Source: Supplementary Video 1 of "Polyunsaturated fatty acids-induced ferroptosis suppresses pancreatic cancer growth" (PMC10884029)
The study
The authors give human pancreatic cancer cell lines different long-chain fatty acids, saturated and unsaturated, bound to albumin (BSA), and test how each affects the cells, with cell counts, biochemical assays and time-lapse imaging.

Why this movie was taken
It follows live cells continuously after the fatty acid is added, to complement counts made at fixed times. The file's caption gives no details; from the text and the matching figure, these are most likely MIA-Paca2 cells treated with linoleic acid (an 18-carbon polyunsaturated fatty acid; 60 µM with 150 µM BSA in 1% serum medium), though cell line and treatment are not labelled in the frames. Cells were serum-deprived for 24 h in a glass-bottom dish, and imaging began immediately after the switch to fatty acid medium. Single panel, phase contrast, greyscale, with no fluorescent marker. The printed clock, read as hours:minutes, runs from 0:00 to 27:45, about 5 min per frame (334 frames). No scale bar is visible.

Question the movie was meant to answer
How do the cells' number, shape and behaviour change, if at all, over time after the fatty acid is added, and when?

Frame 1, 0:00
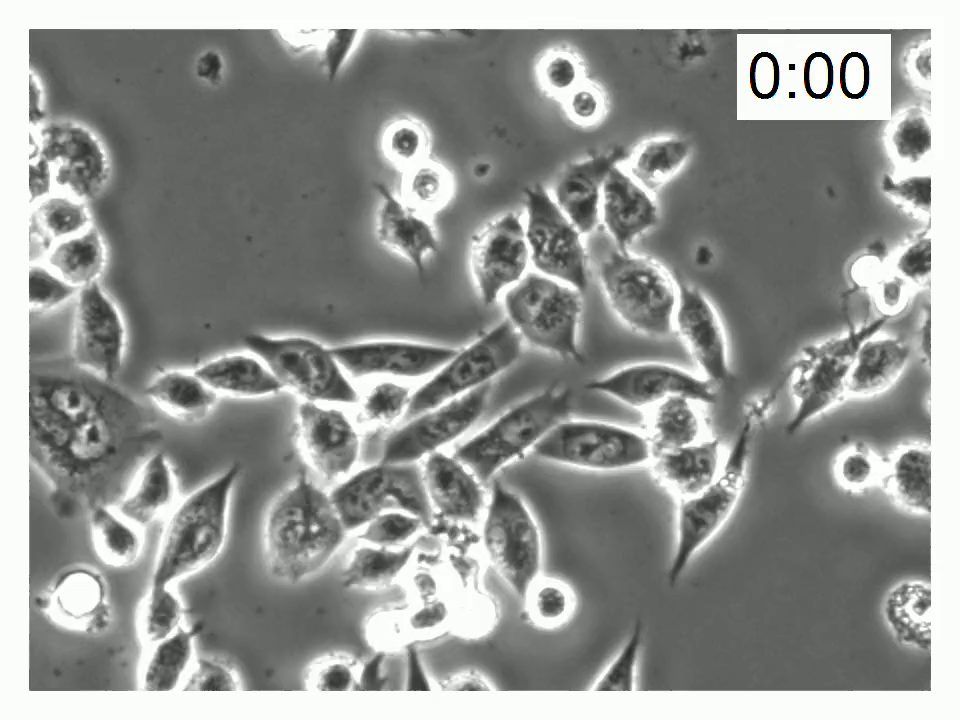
These are adherent human pancreatic carcinoma cells, probably MIA-Paca2, and most are alive and attached as the fatty acid arrives. Spindle and polygonal cells lie flat on the glass, with tapered ends anchored by adhesions and actin, and intact nuclei with dark nucleoli show through thin cytoplasm. They group in loose clusters with open glass between them, so they have room to migrate and divide. One very large, spread cell at the edge may be polyploid.

Not all are healthy: rounded, strongly refractile cells, some in pairs, could be in mitosis or loosely attached, while the bright, lumpy aggregate below the central cluster and its granular debris look like dying or dead cells. This damage predates any fatty acid effect, and 24 h of serum deprivation probably contributed to it.

Cells normally take up albumin-bound linoleic acid and activate it to acyl-CoA, then build it into membranes, store it in lipid droplets or oxidise it. Its double bonds also make membrane lipids prone to peroxidation, so the same molecule could feed growth or injure the cell. The experiment probes which outcome wins. Phase contrast can report rounding, blebbing, detachment and division, but cannot by itself identify a death pathway.

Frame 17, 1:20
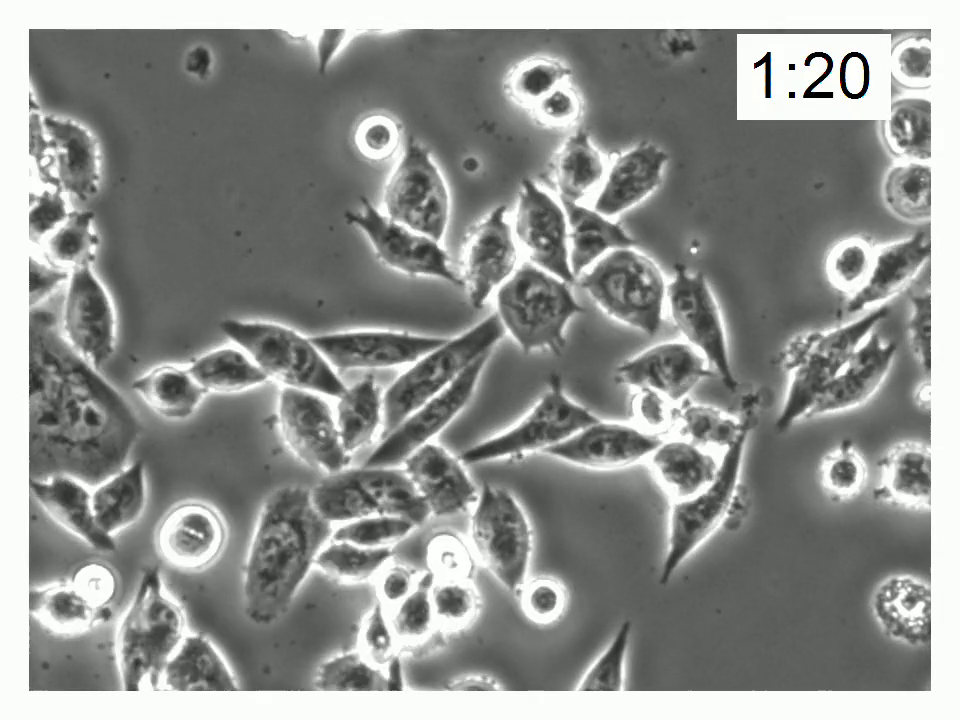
The culture stays viable and active through the first 80 minutes, and at least one cell commits to mitosis. The long spindle cell at the lower left stays flat until 0:55, then by 1:05 has become a smooth, refractile sphere. By 1:20 a straight bar crosses it, probably chromosomes aligned at metaphase or just separating. Such rounding normally follows CDK1-driven release of adhesions and tightening of cortical actomyosin. Entry this soon means the cell was probably already in G2, so it says little about growth stimulated by the fatty acid.

The lower cell of the pair above the clusters is attaching and flattens by 0:40, while the uppermost pair only bulges and stays refractile. They could be post-mitotic daughters or loosely attached cells. The bright aggregate opens into separate rounded cells with dark contents, so I was too quick to call it mostly dying.

In the right cluster, one cell rounds up, then gives way to irregular lumps by 1:20; division or blebbing could explain this. At the right edge, a cell that had been round and refractile loses its halo at 1:15 and swells into a pale disc, an early sign of lost volume control. I see no widespread toxicity yet.

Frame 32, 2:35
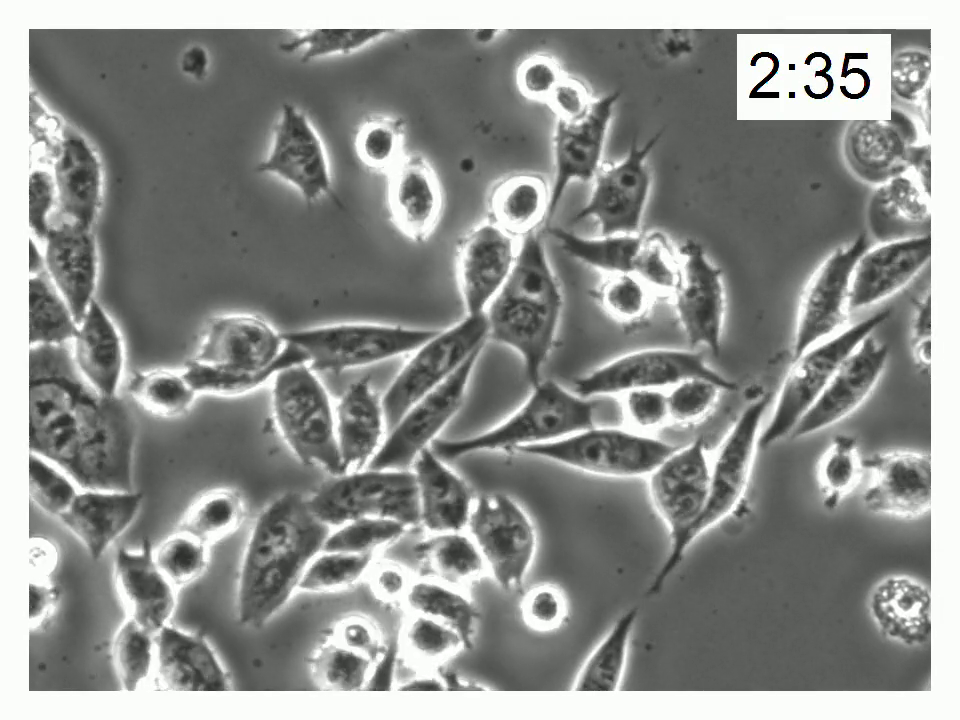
The culture is still dividing, and its daughters go through an unusually violent but reversible phase of blebbing. The lower-left mitotic cell has split into two lobes by 1:30, so the bar at 1:20 was late metaphase or early anaphase. The lobes then stretch into a lumpy, contorted chain through 1:45 and 2:00, yet resolve by 2:35 into two smooth, rounded cells with dark interiors. At mitotic exit, strong actomyosin contraction probably drives cytoplasm through weak spots in the cortex until the cortex rebuilds and the blebs retract.

This settles the right-cluster lumps in favour of division: they resolve into a round pair that persists to 2:35. A polygonal cell in the upper cluster rounds by 1:45 and becomes lobed by 2:10, probably also dividing, though its second daughter is still irregular. Another cell there is round at 2:35. Blebbing alone therefore cannot count as death here; whether the fatty acid exaggerates it needs a control.

Two right-edge cells do look lost. Both have become pale, ballooned discs without a halo by 1:45 and hold grainy cores by 2:35, as if their membranes failed. They were already rounded early on, so damage from before treatment may contribute. Elsewhere, one cell migrates away from its neighbour, and a rounded cell at the right spreads into a spindle.

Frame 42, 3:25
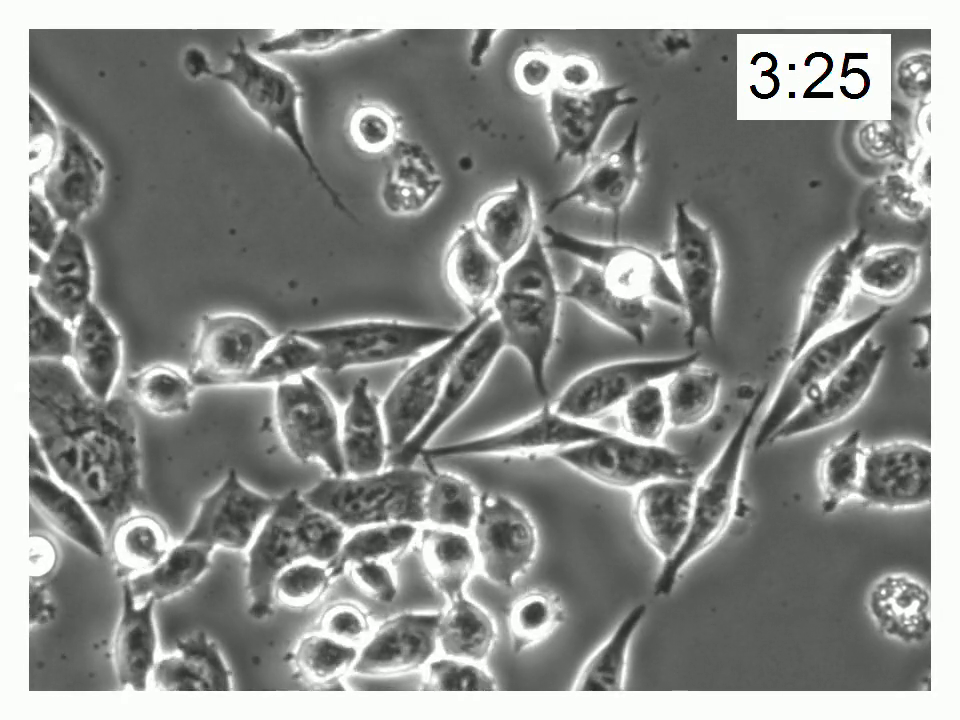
Lytic death now appears inside the field as well as at its right edge, while the newborn daughter cells recover. The lower cell of the pair above the clusters, which had attached earlier, rounds by 2:30 and swells by 2:50 into a smooth, paler body with a visible nucleus. By 3:00 it has lost its bright halo and collapsed into a granular remnant that stays put. Such an abrupt change suggests the plasma membrane failed and cytoplasm leaked out, rather than the shrinkage and fragmentation of classical apoptosis. Lipid peroxidation (ferroptosis) could do this, but so could other necrosis, or damage from before treatment; these few early cells cannot decide.

Elsewhere, the lower-left daughters and the right-cluster pair flatten, as does one upper-cluster daughter, so adhesion and spreading still work. Its presumed sibling may instead be the small, highly refractile sphere over a spindle cell, possibly dying. The round cell beside it respreads after 3:10 without visible cleavage. A solitary cell elongates and crawls away, trailing a long tail.

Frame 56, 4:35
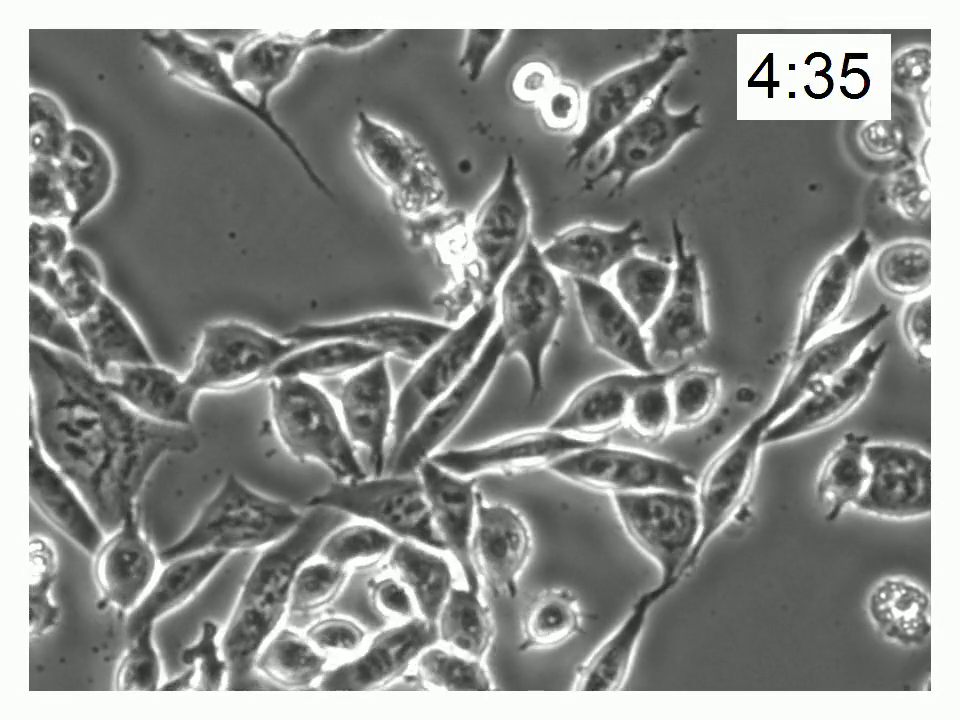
The culture still favours attachment and spreading, and death stays confined to a few cells at the right edge. The small refractile sphere in the upper cluster, which I suggested might be dying, loses its halo by 3:50 and wedges flat between its neighbours by 4:35, so it was viable and probably the missing daughter. The surviving cell of the pair above the clusters also elongates, against its lysed partner. The lower-left daughters flatten too, and the giant cell pushes out a broad lamella, probably driven by branched actin, so adhesion and protrusion remain intact.

At the same time another upper-cluster cell rounds up, becoming a smooth sphere from about 4:00 to 4:25, then abruptly a bright, lumpy mass by 4:35. This resembles the earlier divisions, where half an hour of rounding gave way to blebbing at mitotic exit, but apoptotic blebbing looks similar; two resolved daughters would decide it.

At the right edge, a spindle rounds by 3:30, then loses its halo and swells by 4:15 into a pale, grainy disc, close to the two cells that ballooned earlier. A second pale disc appears below it by 4:30. This looks like failing volume control rather than mitosis, and the losses are gathering in one place. The refractile pair at the top stays unspread.

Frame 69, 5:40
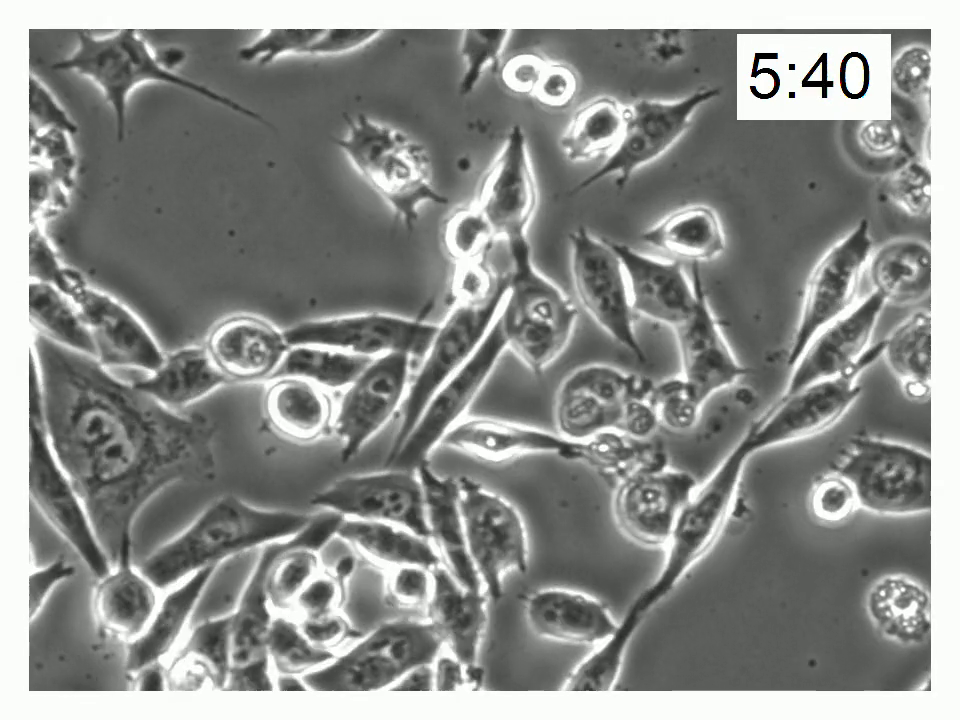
Clustered death now moves into the middle of the field: neighbouring cells in the right cluster swell and fail one after another. They are still flat or spindle-shaped at 5:10. By 5:20 the lower spindle balloons into lumps and the triangular cell rounds up with grainy contents; by 5:30 the adjoining elongated cell swells and pales, and by 5:40 the two rounded neighbours beside it, the sisters born in this cluster at about 1:30, are pale and blistered too. This swelling with a fading halo suggests membrane failure, as in the 3:00 death. In other human cells, ferroptosis can pass between neighbours as waves of reactive oxygen species (PMC11639682), so the sequence fits linoleate peroxidation, but shared local stress or another necrosis could also explain it.

The lumpy upper-cluster mass resolves into two round cells, favouring division over apoptosis. Elsewhere, two cells in the left-central cluster round up, as do others; mitosis and early injury cannot yet be separated. The giant cell remains spread and a spiky cell elongates, so vulnerability is uneven.

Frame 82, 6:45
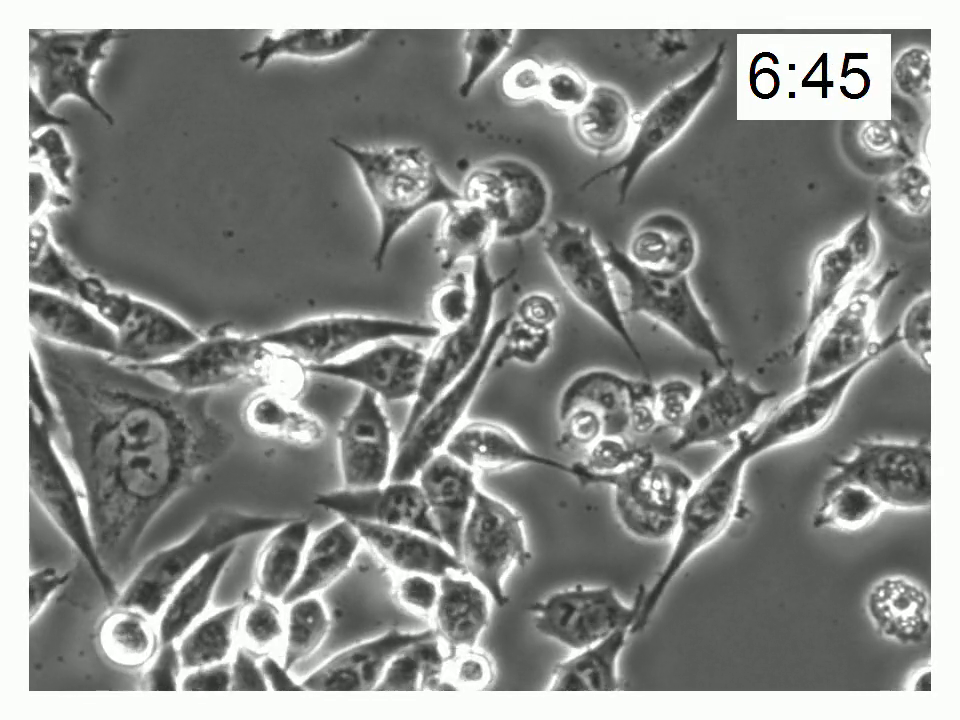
Lytic death is now spreading through separate parts of the culture, while other cells still divide. The two rounded left-central cells take opposite paths. The upper swells and turns grainy by 5:50, then collapses to small remnants by 6:00, as if its membrane failed. The lower stays a tight, refractile sphere until 6:00, blebs violently at 6:10 and resolves toward two bodies by 6:45, most likely another division.

In the upper-central group, a spindle cell balloons into a large, pale sphere between 5:50 and 6:10, and the cell below it rounds and collapses over the same period. Two more cells nearby balloon and pale. Rapid swelling suggests lost ion and water control, compatible with ferroptosis but not specific to it. Spindle cells touching the left-central remnant stay intact, so contact alone does not transmit death; individual peroxide defences may differ.

Daughters in the lower cluster spread and wedge together, while a cell at its left edge rounds by 6:10, possibly for mitosis.

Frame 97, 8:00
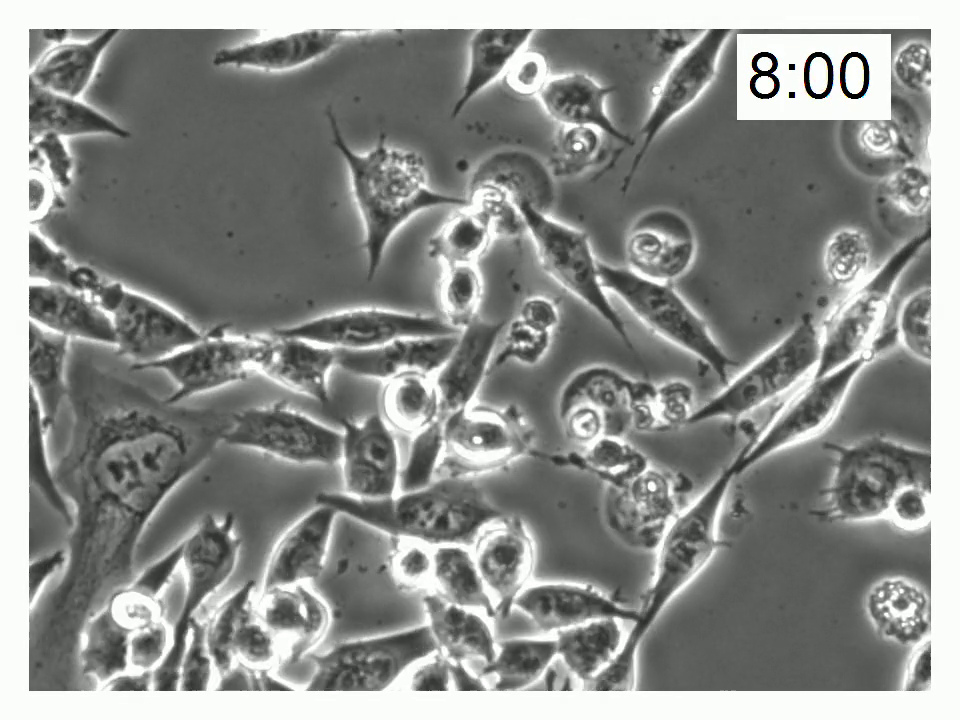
Death slows to scattered cells over this interval, while division and spreading carry on beside it. In the right-hand group a spindle cell balloons into a pale oval by 7:00–7:10, then collapses to a grainy remnant by 7:30. It had lain against the right-edge cell that ballooned after 4:00 and collapsed by 6:15, so injury could have passed between them; its other elongated neighbours stay intact, so contact does not guarantee death. The large upper-central sphere fades to a pale ghost, and the swollen cell at the top also pales and shrinks, as expected if contents leak through failed membranes; the lipid-peroxidation explanation remains untested.

The left-central blebbing cell did divide: one daughter flattens by 7:20 and crawls off as a spindle, and the other spreads by 7:50. The rounded cell at the lower cluster's edge splits at 7:00, blebs, and yields two round bodies by 8:00, supporting mitosis. One formerly refractile top cell also spreads.

A long central spindle cell rounds smoothly between 7:50 and 8:00, and a lower-cluster cell rounds by 7:50. Both could be entering mitosis or in early injury; subsequent cleavage or swelling would distinguish these.

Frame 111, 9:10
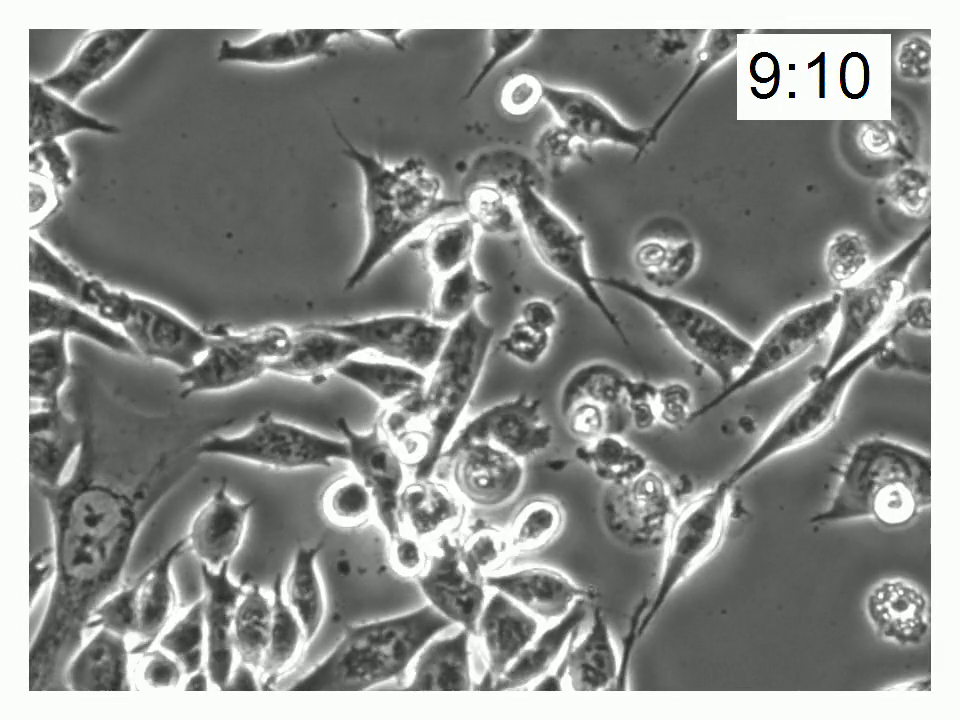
Division and lytic death now proceed side by side: of the two central cells that were round at 8:00, one divides and the other dies. The left one pinches into an hourglass by 8:25, blebs violently across its neighbour at 8:35, then gathers into separate masses, again fitting mitotic exit, though both daughters are not yet clearly resolved. The right one loses its halo from 8:25 and by 8:35 is a pale, grainy balloon that never recovers, suggesting membrane failure; the spiky cell touching it stays flat.

A cell just below runs through a brisk mitosis: it rounds by 8:45, shows a bar at 9:00, probably aligned chromosomes, and is two-lobed by 9:10. So the division machinery still works after nine hours. Beside it, a flat cell contracts into a bright, lumpy mass and a spindle abruptly rounds, both with fates undecided.

Earlier round pairs in the upper-central and lower clusters flatten, replacing some losses. Death remains selective, but its cause is still unproven.

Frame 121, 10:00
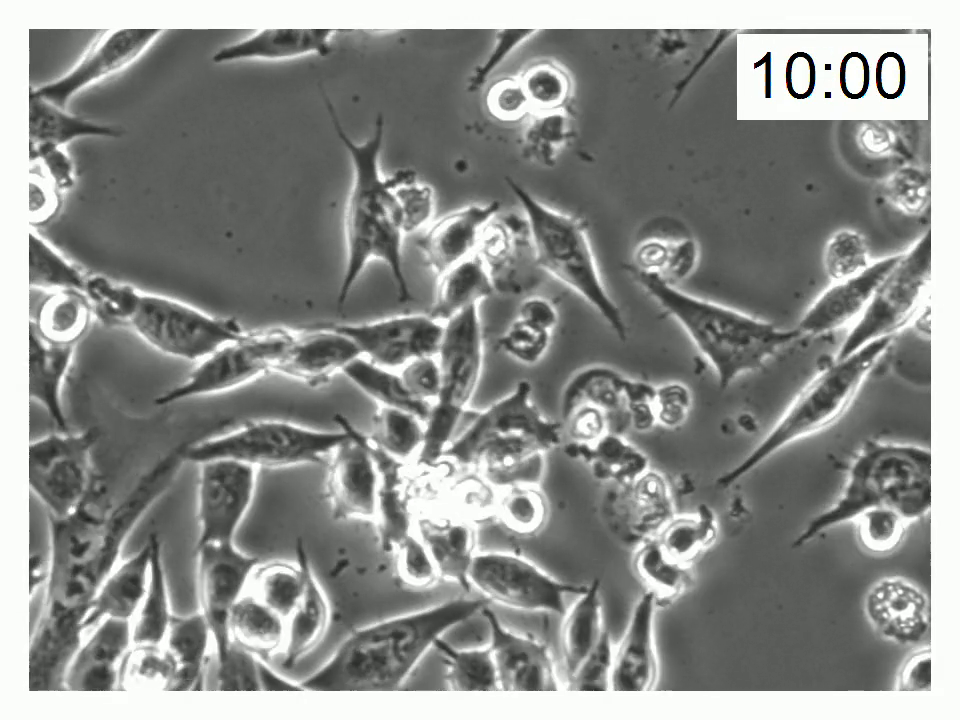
Division dominates this interval, and I see no clear new ballooning death. The long spindle to the right rounds by 9:20, stretches into an oval at 9:35, blebs at 9:45 and settles into two bodies by 10:00. A lower-cluster cell likewise blebs at 9:25 and is paired from 9:35. The earlier hourglass cell probably divided too: its two bodies separate by 9:35 and flatten among their neighbours, and the adjacent round cell spreads as well.

The contracted central cell is different. It is intensely refractile by 9:25, then breaks up into small beads by 9:50 without resolving into daughters. This longer blebbing now leans toward death, perhaps apoptosis, though delayed mitotic exit remains possible. Overlap hides one member of the two-lobed pair beside it; the other stays round.

The old swollen bodies shrink or fade, while the spiky neighbour stays attached. A spindle at the top and a cell at the left edge round by 9:45, fates open.

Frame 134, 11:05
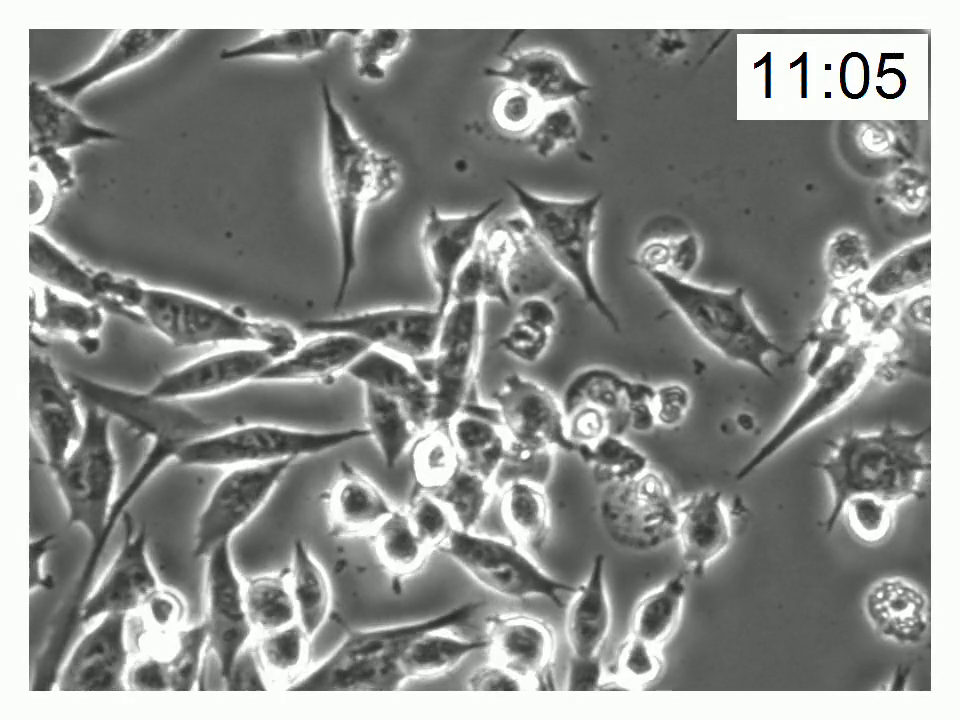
Division and respreading still dominate this interval, and I see no unmistakable new ballooning death. The beaded central mass that I leaned toward calling apoptosis gathers by 10:45 into a compact, intensely refractile body beside flattening cells. It has neither broken into debris nor spread, so delayed mitotic exit and a condensed, dying cell both remain possible, and crowding hides whether a sister exists.

The daughters of the long spindle cell separate by 10:20. One spreads beside the old ghost and the other elongates, so adhesion and polarity recover within about an hour. The lower-cluster pair also flattens, and one cell of the round pair at the top spreads by 10:30.

New blebbing continues elsewhere. The left-edge round cell stretches at 10:10 and turns lumpy by 10:20, while a lower-left cell blebs and then gathers into rounded bodies. In the right-hand group, a cell rounds by 10:45 and erupts into blebs by 11:05. All resemble mitotic exit, but only resolved daughters would exclude death. One cell above the central ghosts has become rounder and grainier, perhaps early injury.

